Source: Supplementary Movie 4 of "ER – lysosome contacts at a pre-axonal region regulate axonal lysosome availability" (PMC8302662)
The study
The authors change the shape or position of ER tubules in cultured rat hippocampal neurons and film lysosomes in the cell body and axon.

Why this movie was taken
It tests ER position. All neurons express LAMP1-RFP (late endosomes and lysosomes), SBP-tagged GFP-RTN4 (ER tubules) and a fill showing cell shape. SBP binds Strep, so a Strep-tagged motor can haul ER tubules. Columns: control, no added motor; + Strep-KIFC1, a minus-end motor meant to pull ER tubules out of the axon into the cell body and dendrites; + KIF5A-Strep, a plus-end motor meant to move them from the cell body to the distal axon. Rows: LAMP1 alone and SBP-RTN4 alone (both dark on light), then a merge with fill (LAMP1 magenta, RTN4 green); the merge looks the same in the first and last frames, so may be a still. Each strip is a straightened 30 µm stretch of proximal axon. The paper's kymographs run anterograde left to right; the strips probably do too. No clock is shown; the methods give live imaging every 1 or 1.5 s for 120 or 300 s.

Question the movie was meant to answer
Does moving ER tubules towards the cell body or towards the distal axon alter the number or movement of lysosomes in the proximal axon, and if so, how?

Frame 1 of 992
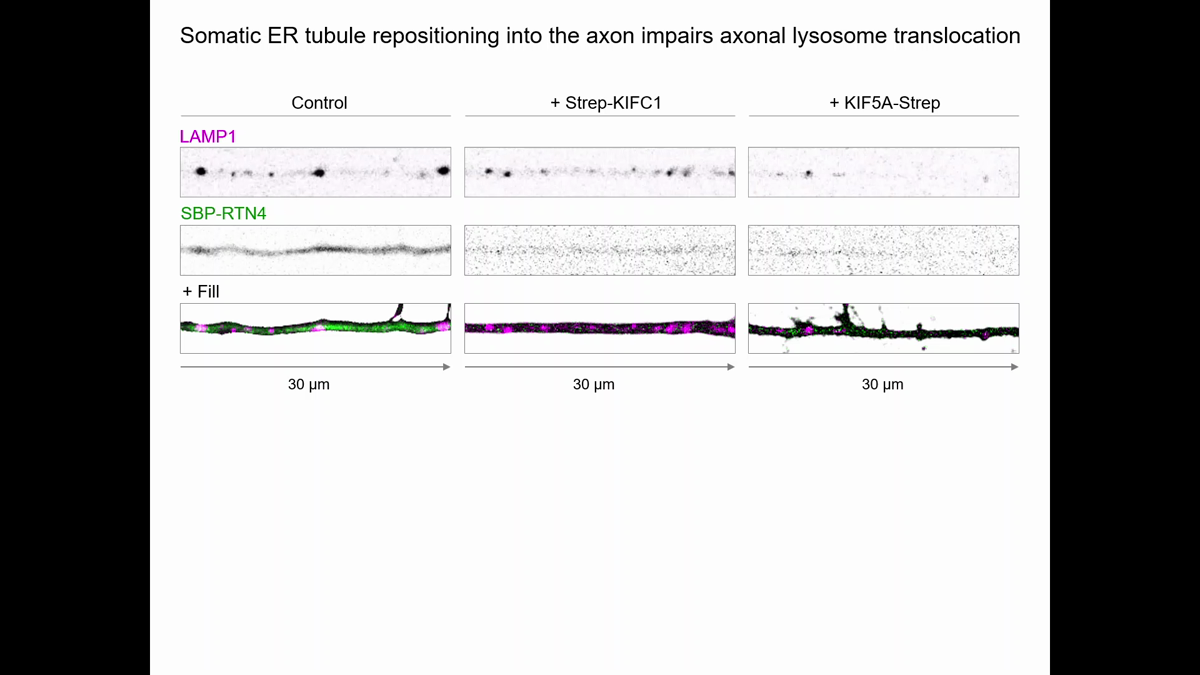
Axonal lysosomes depend on transport: dynein carries them toward the cell body, and plus-end kinesins such as kinesin-1 carry them outward along axonal microtubules, whose plus ends point distally. ER tubules, shaped by curvature proteins such as RTN4, run from the cell body through the axon and contact lysosomes; in other cells such contacts influence lysosome fission, maturation and motor loading. By hauling the tubules either way, the experiment asks whether lysosomes need ER in the cell body, in the axon, or both.

In the control axon, RTN4 marks an essentially continuous ER strand, and LAMP1 organelles include three large, bright bodies plus smaller puncta. With KIFC1, RTN4 falls almost to noise, as expected if axonal tubules have been pulled out, yet several mostly small lysosomes remain. With KIF5A, RTN4 is also nearly absent here, so the tubules have probably passed into the distal axon, outside this stretch. This axon holds only one distinct lysosome and a few faint ones.

Both motors thus leave this segment poor in labelled ER but with different lysosome loads, hinting that ER remaining in the cell body matters for lysosome supply. That is a guess from one axon per condition, and a single frame says nothing yet about movement.

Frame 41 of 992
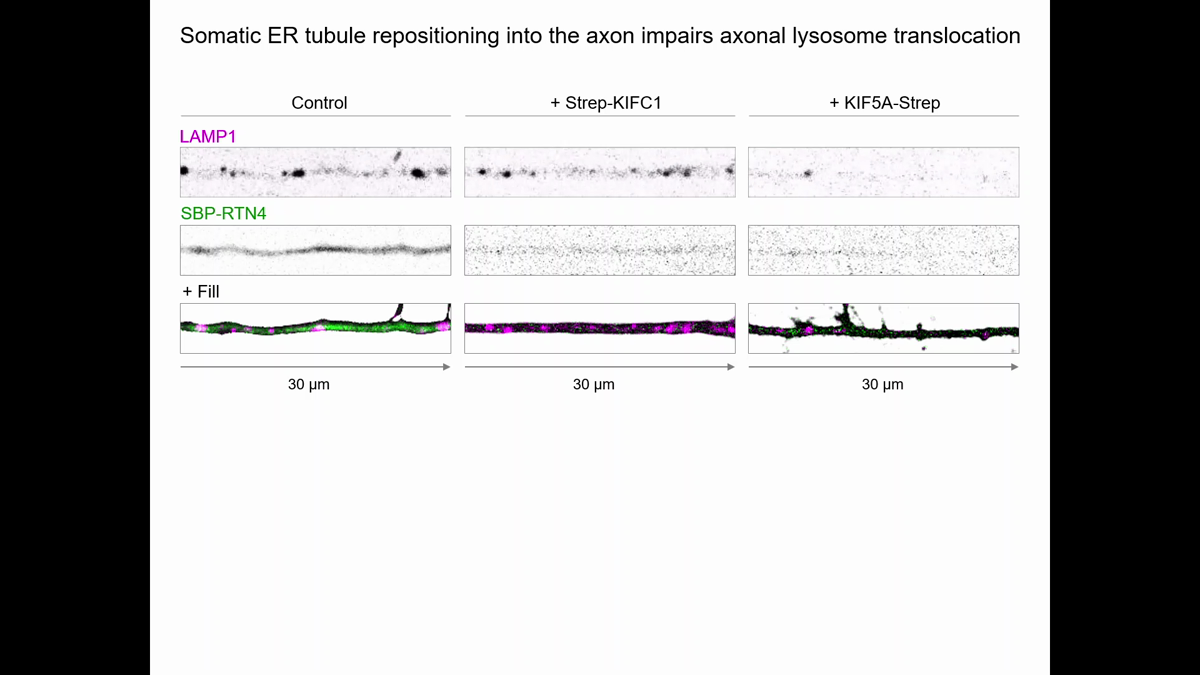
In the control axon, dynein is probably driving the large LAMP1 organelles back toward the cell body. The opening image is held until about frame 38, so this interval adds only one or two new images, about 1–2 s if imaging was every second. In that step each of the three bodies moves about 2–3 µm toward the proximal end, and the first is now leaving the segment. A small punctum near 5.5 µm and LAMP1 signal along the side branch keep their places, which argues against drift. Large, mature or autophagy-derived lysosomes are known to favour retrograde transport in axons. Smaller puncta have also rearranged, one now lying beside the middle body.

With KIFC1, most lysosomes hold their places, though the most proximal one and one in the distal group each shift about half a micrometre proximally.

With KIF5A, the single distinct lysosome stays put, but a second or two is too short to say anything about supply.

The RTN4 strips do not change at all, noise included, so they are stills and cannot show ER moving with the lysosomes.

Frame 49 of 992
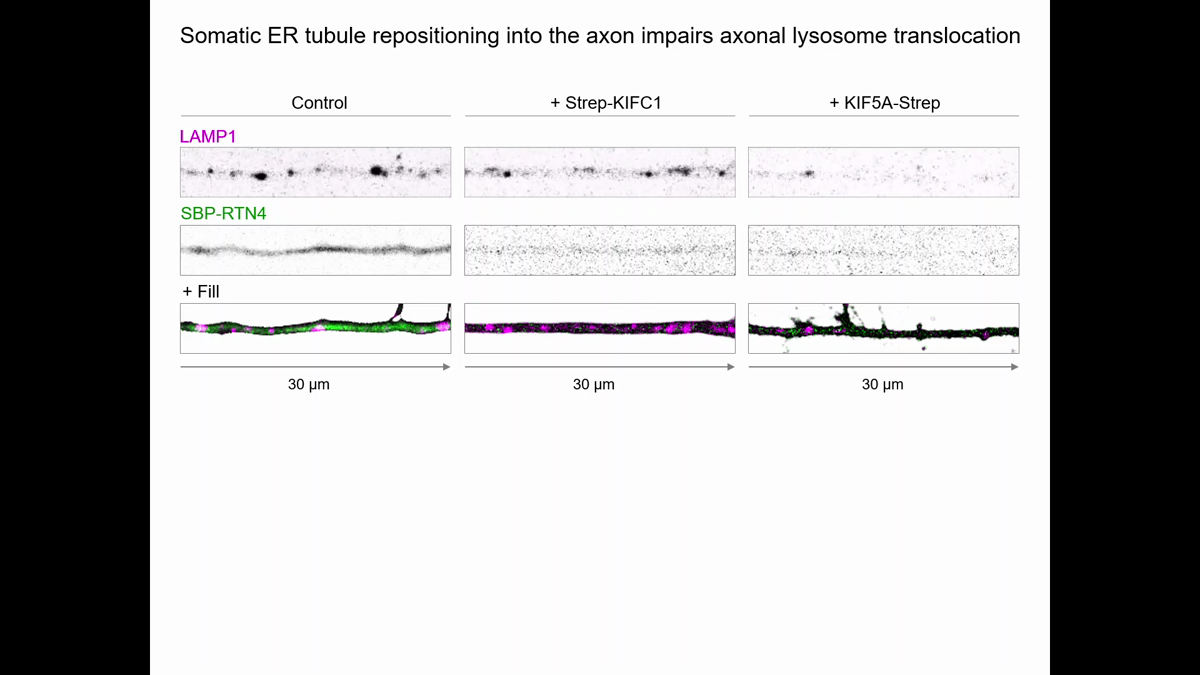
Dynein is probably driving a steady, fast inward run of large lysosomes in the control axon. The two remaining large LAMP1 bodies each travel about 4–4.5 µm toward the cell-body end, roughly 1.5 µm per new image, which continues the pace of the previous step. The first body has left the segment. The middle body passes a small punctum near 12 µm that hardly moves, so this is selective transport rather than drift. The distal body also passes the side-branch junction and stays in the main shaft.

With KIFC1, one lysosome separates from the distal group and moves about 2 µm proximally, while another enters from the distal side. The most proximal one disappears, probably by exiting, and its neighbour near 4.5 µm stays anchored. Proximal transport can therefore proceed where labelled axonal ER is scarce.

With KIF5A, the lone lysosome remains stationary and no carrier enters, but only about three new images have passed, too few to judge supply.

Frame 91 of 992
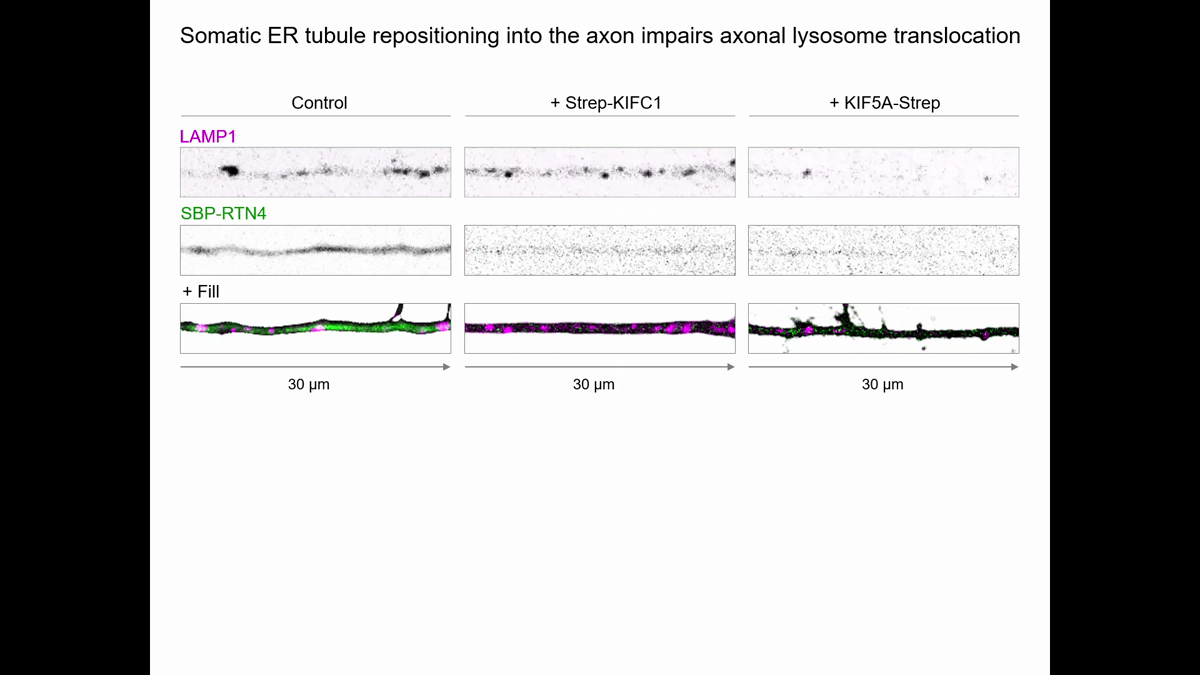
In the control axon, dynein probably keeps two large lysosomes in sustained processive runs toward the cell body. One crosses about 8 µm and leaves proximally, while the other covers roughly 16 µm with no visible pause or reversal, a little over 1 µm per new image. By the end it looks elongated, most simply because it overlaps a small punctum that has held its place near 5.5 µm. Smaller puncta rearrange behind it and gather near the branch, but I cannot assign their direction.

With KIFC1, dynein probably runs two lysosomes inward. One pauses near 19–20 µm until about frame 77 and then reaches 15 µm. The other enters distally, passes the stationary group near 24 µm and reaches 20 µm, a gain of about 8 µm. The organelle near 4.5 µm stays anchored. The axon thus holds both parked and mobile lysosomes without much labelled ER.

With KIF5A, the lone lysosome and faint puncta near 19 and 26 µm remain fixed. No carrier crosses in about 14 images, although few lysosomes leave little to judge.

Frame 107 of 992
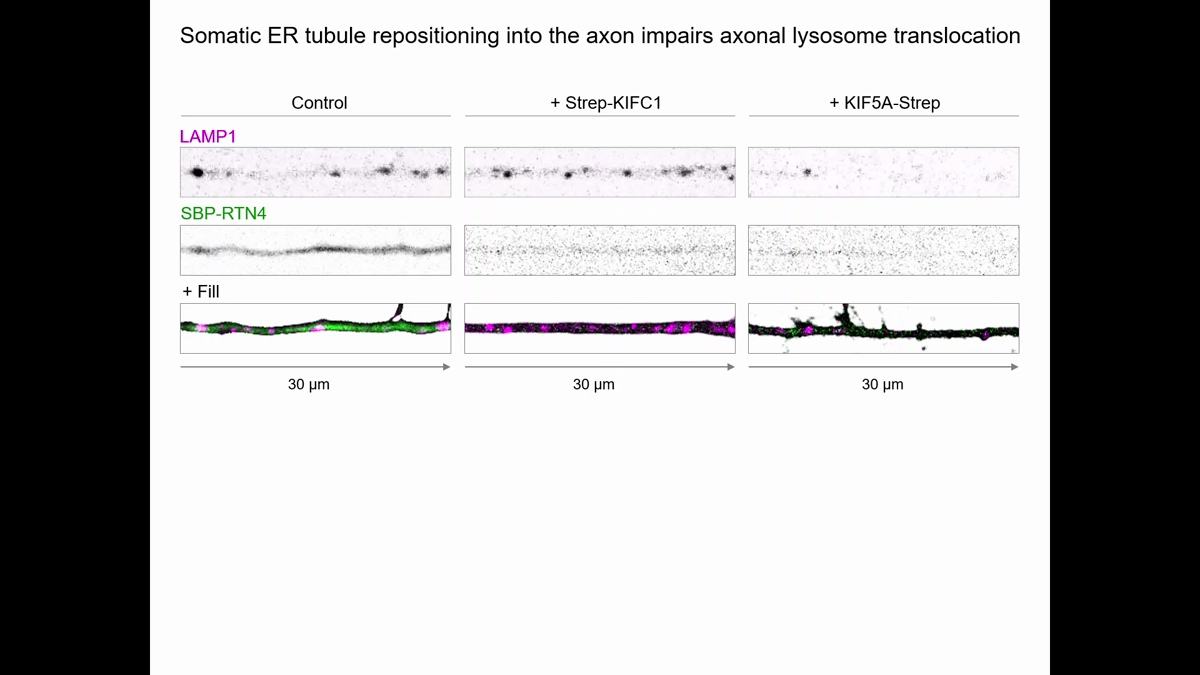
Kinesin and dynein now visibly run opposing traffic in the control axon. A small elongated LAMP1 carrier emerges from the distal side of the large lysosome and covers about 14 µm outward in a steady run, probably driven by a plus-end kinesin. It gains about 3.3 µm per new image, so if imaging was every second it is faster than the 1.5 µm/s average reported for outward LAMP1 carriers in hippocampal proximal axons (PMC7478246), and motion during the exposure may add to its length. As the carrier separates, the large body becomes compact and round and leaves a stationary punctum behind near 5.5 µm, so its earlier elongation was probably overlap, although budding is not excluded. The body slows during that encounter, then speeds up toward the cell body.

With KIFC1, the two middle lysosomes continue inward by about 4 and 2 µm, while the most proximal one stays put. Retrograde transport persists where labelled ER is scarce. I see no clear outward run here.

With KIF5A, the lone lysosome remains fixed and no carrier crosses in the time a control carrier covers half the segment.

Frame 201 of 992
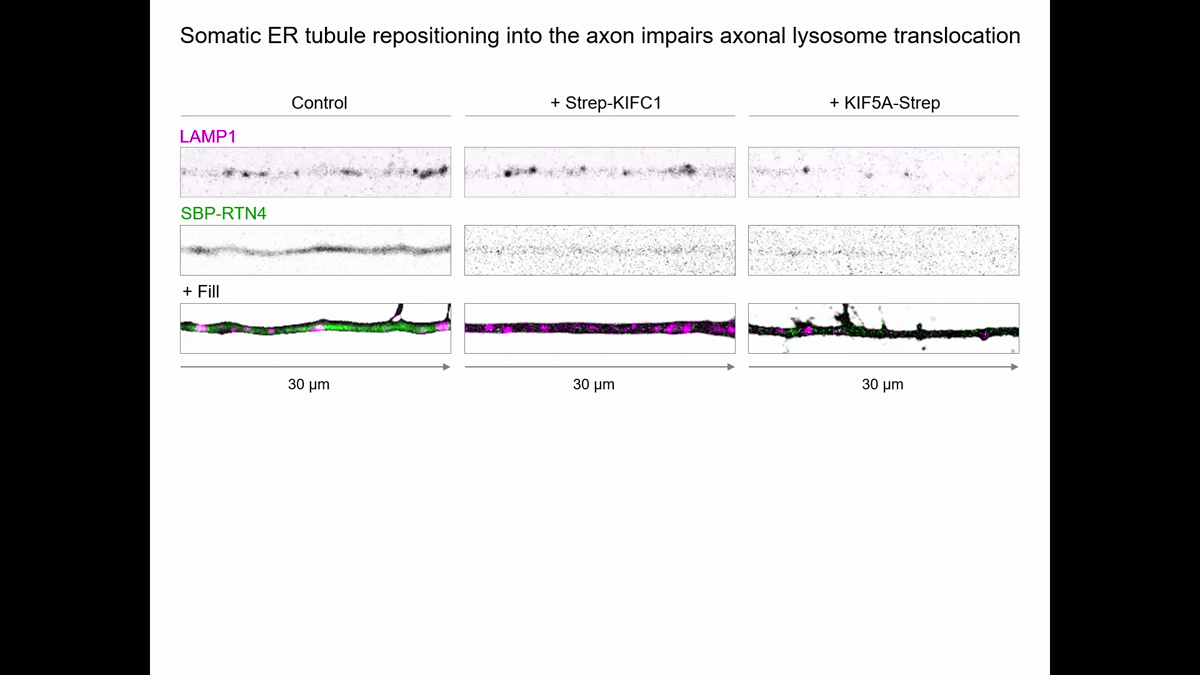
The KIF5A axon still sends lysosomes toward the cell body, although few are present. A faint LAMP1 punctum leaves the position near 26 µm around frame 128, pauses near 20.5 µm and reaches about 17 µm. A second goes from near 18.5 µm to about 13 µm. Both are inward, probably under dynein, so transport machinery works there while the brightest lysosome near 6 µm stays fixed. No outward run can be followed.

In the control axon, the large inward-moving body leaves proximally early on. A smaller carrier then crosses about 25 µm inward between frames 123 and 171, near 1.4 µm per new image. By the end a cluster fills the stretch just beyond the branch, partly around puncta that had already been holding there.

With KIFC1, dynein probably drives the clearest runs. One lysosome approaches the parked proximal one, passes it and exits, covering about 10 µm. A second pauses near 13.5 µm for some 50 frames, then runs to about 3 µm short of the same parked organelle. Parking therefore belongs to individual lysosomes and does not block the track.

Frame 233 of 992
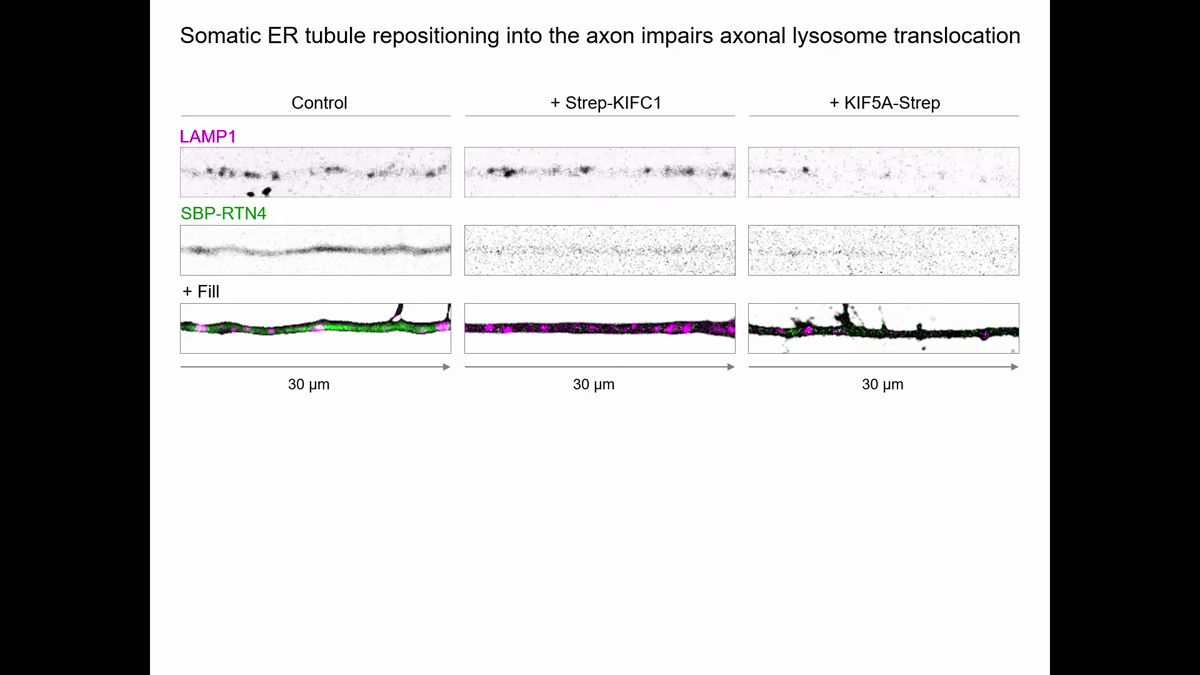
Dynein is probably running lysosomes inward in all three axons. With KIF5A, a LAMP1 punctum goes from about 13 to 3 µm, passing the fixed bright lysosome near 6 µm, at about 1 µm per new image. A second advances from 17 to 15 µm, and a third, faint one enters past 26 µm and reaches about 21 µm. Inward traffic therefore survives there, with no outward run visible.

In the control axon, motors disperse the distal cluster within about ten frames, so it was a brief meeting of carriers. One large body from it runs about 13 µm inward at a near-even pace. Two dark bodies that appear abruptly beside the axon lie outside its filled outline, so they probably belong to a neighbouring process and should not be counted.

With KIFC1, a lysosome enters from the cell-body end around frame 217, meets the parked organelle and appears just beyond it, probably an outward, plus-end run. An inward lysosome passes the same place in the opposite direction and emerges about 2 µm beyond. Crossing is the simplest reading, though the two could have swapped identities. Two-way entry and exit thus continue where labelled ER is scarce.

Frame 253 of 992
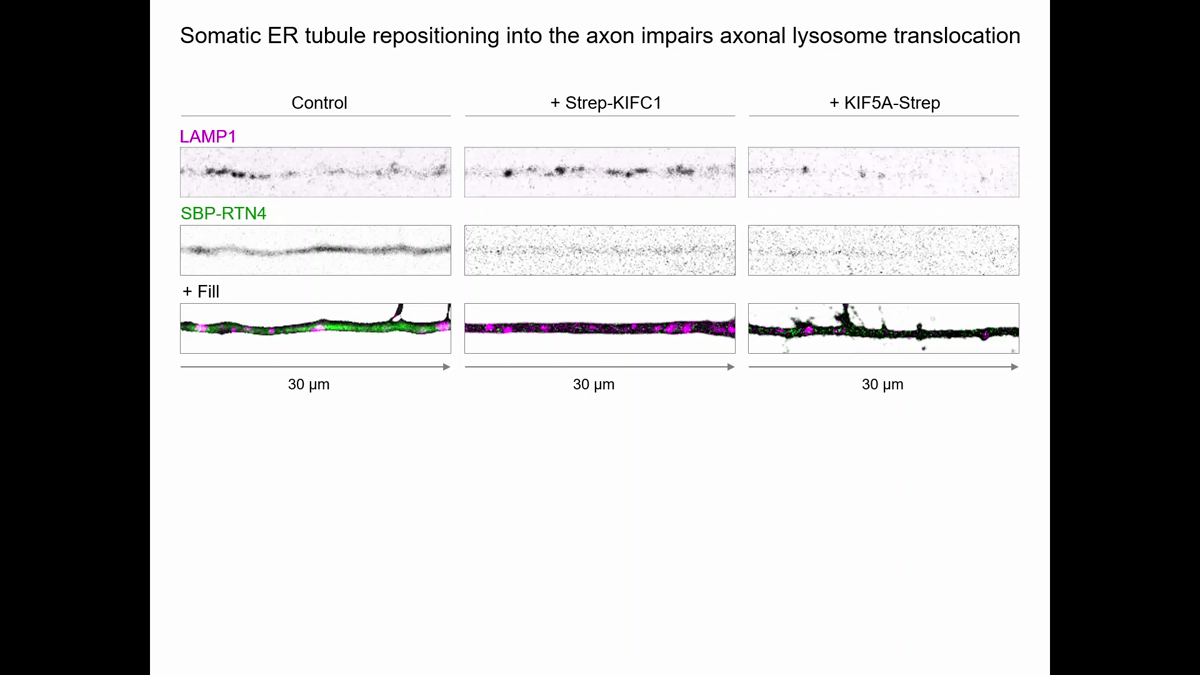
With KIF5A, dynein probably carries a lysosome the rest of the way out of the segment. The LAMP1 punctum that passed the fixed bright lysosome exits proximally near frame 247. Behind it a second goes from 15 to 12.5 µm, and a third from 21 to about 15 µm. Three inward runs with no outward one suggest that return traffic works while entry from the cell body is rare.

In the control axon, two adjacent LAMP1 bodies move about 4 µm inward together, keeping a similar spacing, and join smaller puncta in a proximal row. Moving together suggests a shared track or a physical link, but I cannot tell which. The two bodies outside the fill vanish at the next image, which supports leaving them out of the count.

With KIFC1, the lysosome that emerged beyond the parked one continues about 2 µm inward and exits. The one that emerged on its distal side moves outward from about 5.5 to 10 µm at a modest pace, so passing now looks likelier than bouncing. The parked organelle itself has not moved.

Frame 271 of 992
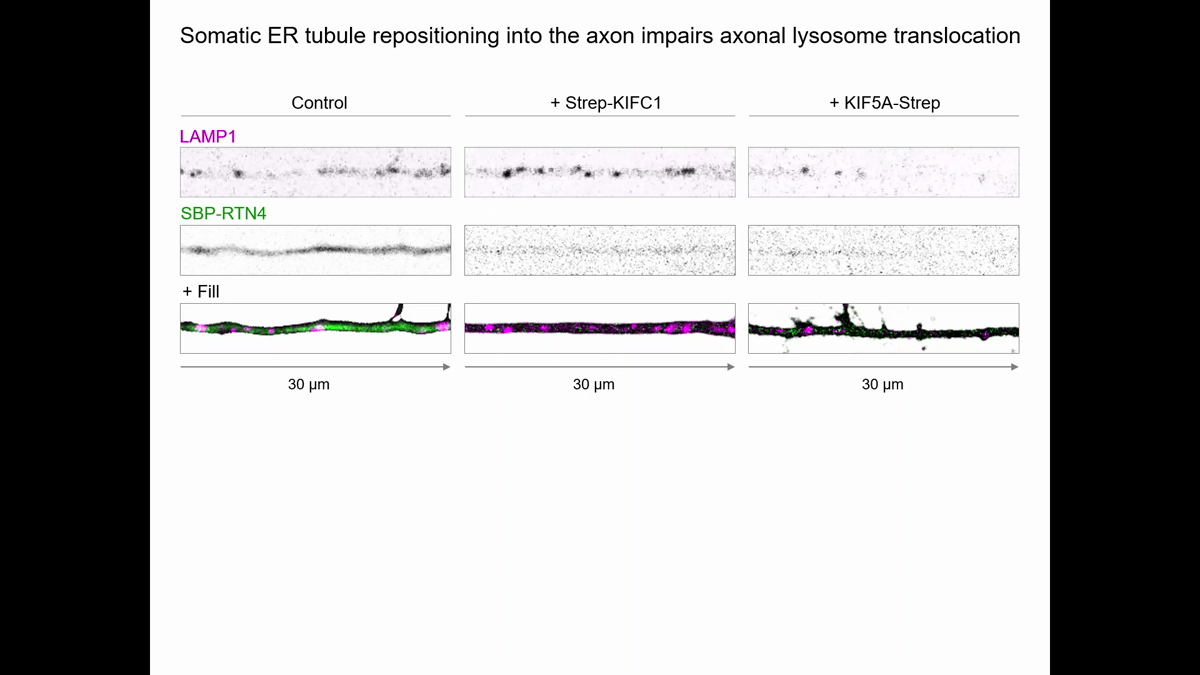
Plus-end kinesin is probably running a LAMP1 carrier outward through the control axon. A carrier leaves the crowded proximal row near 8 µm at frame 255 and appears near 11.5, 14, 17, 20 and 23 µm in successive images, about 3 µm each. It accounts for part of the signal that returns beyond mid-segment while the proximal row thins.

With KIFC1, transport again goes both ways. One member of the mid-axon group probably steps 2–3 µm inward, while the outward lysosome continues from about 10 µm, overlaps a punctum near 12 µm, and probably emerges near 13.5 µm. The parked proximal lysosome and the distal group hold their places. The lysosomes remain numerous without much labelled ER.

With KIF5A, the bright lysosome stays put. One inward LAMP1 punctum pauses near 11.5 µm and then moves on to about 10.8 µm, while another follows from about 14.5 to 12.5 µm. Traffic is sparse and, so far, only inward.

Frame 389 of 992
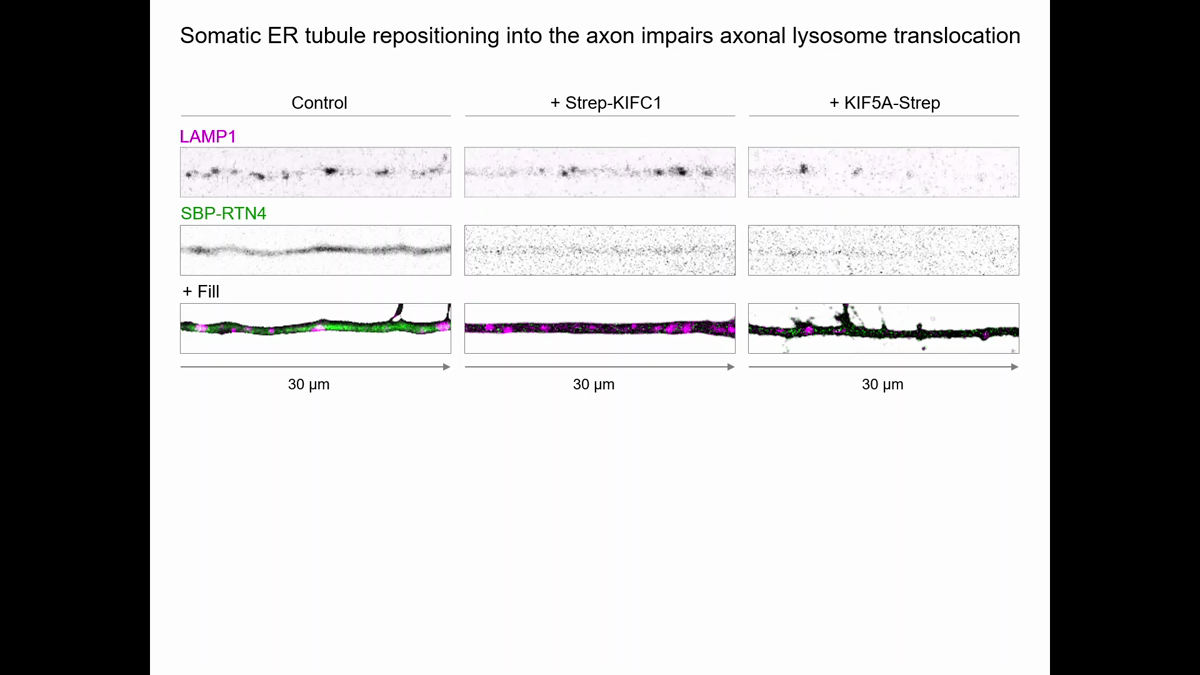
Kinesin is probably sending a lysosome outward in the KIFC1 axon. A LAMP1 body enters at the cell-body end near frame 338, pauses near 4 µm around frame 350, then runs to 22 µm by frame 383, about 2 µm per new image. Another runs out from 3 to 9.5 µm between frames 321 and 335. Dynein probably carries one inward from about 21 to 3 µm between frames 325 and 373. The long-parked lysosome at 4.5 µm creeps inward and exits near frame 330, so its stay was a pause. Both directions thus work with little labelled ER.

With KIF5A, all clear runs are inward. Two puncta reach the bright lysosome, one joining it by about frame 300 and the other after waiting beside it until about 367. Its signal rises by about 60%, so they docked or fused. A third enters distally, covers about 17 µm and parks near 11.5 µm. The axon still delivers lysosomes from the distal side, but I see none arrive from the cell body.

In the control axon, a large body moves inward from the distal edge to about 16.5 µm, with a long pause near 25 µm.

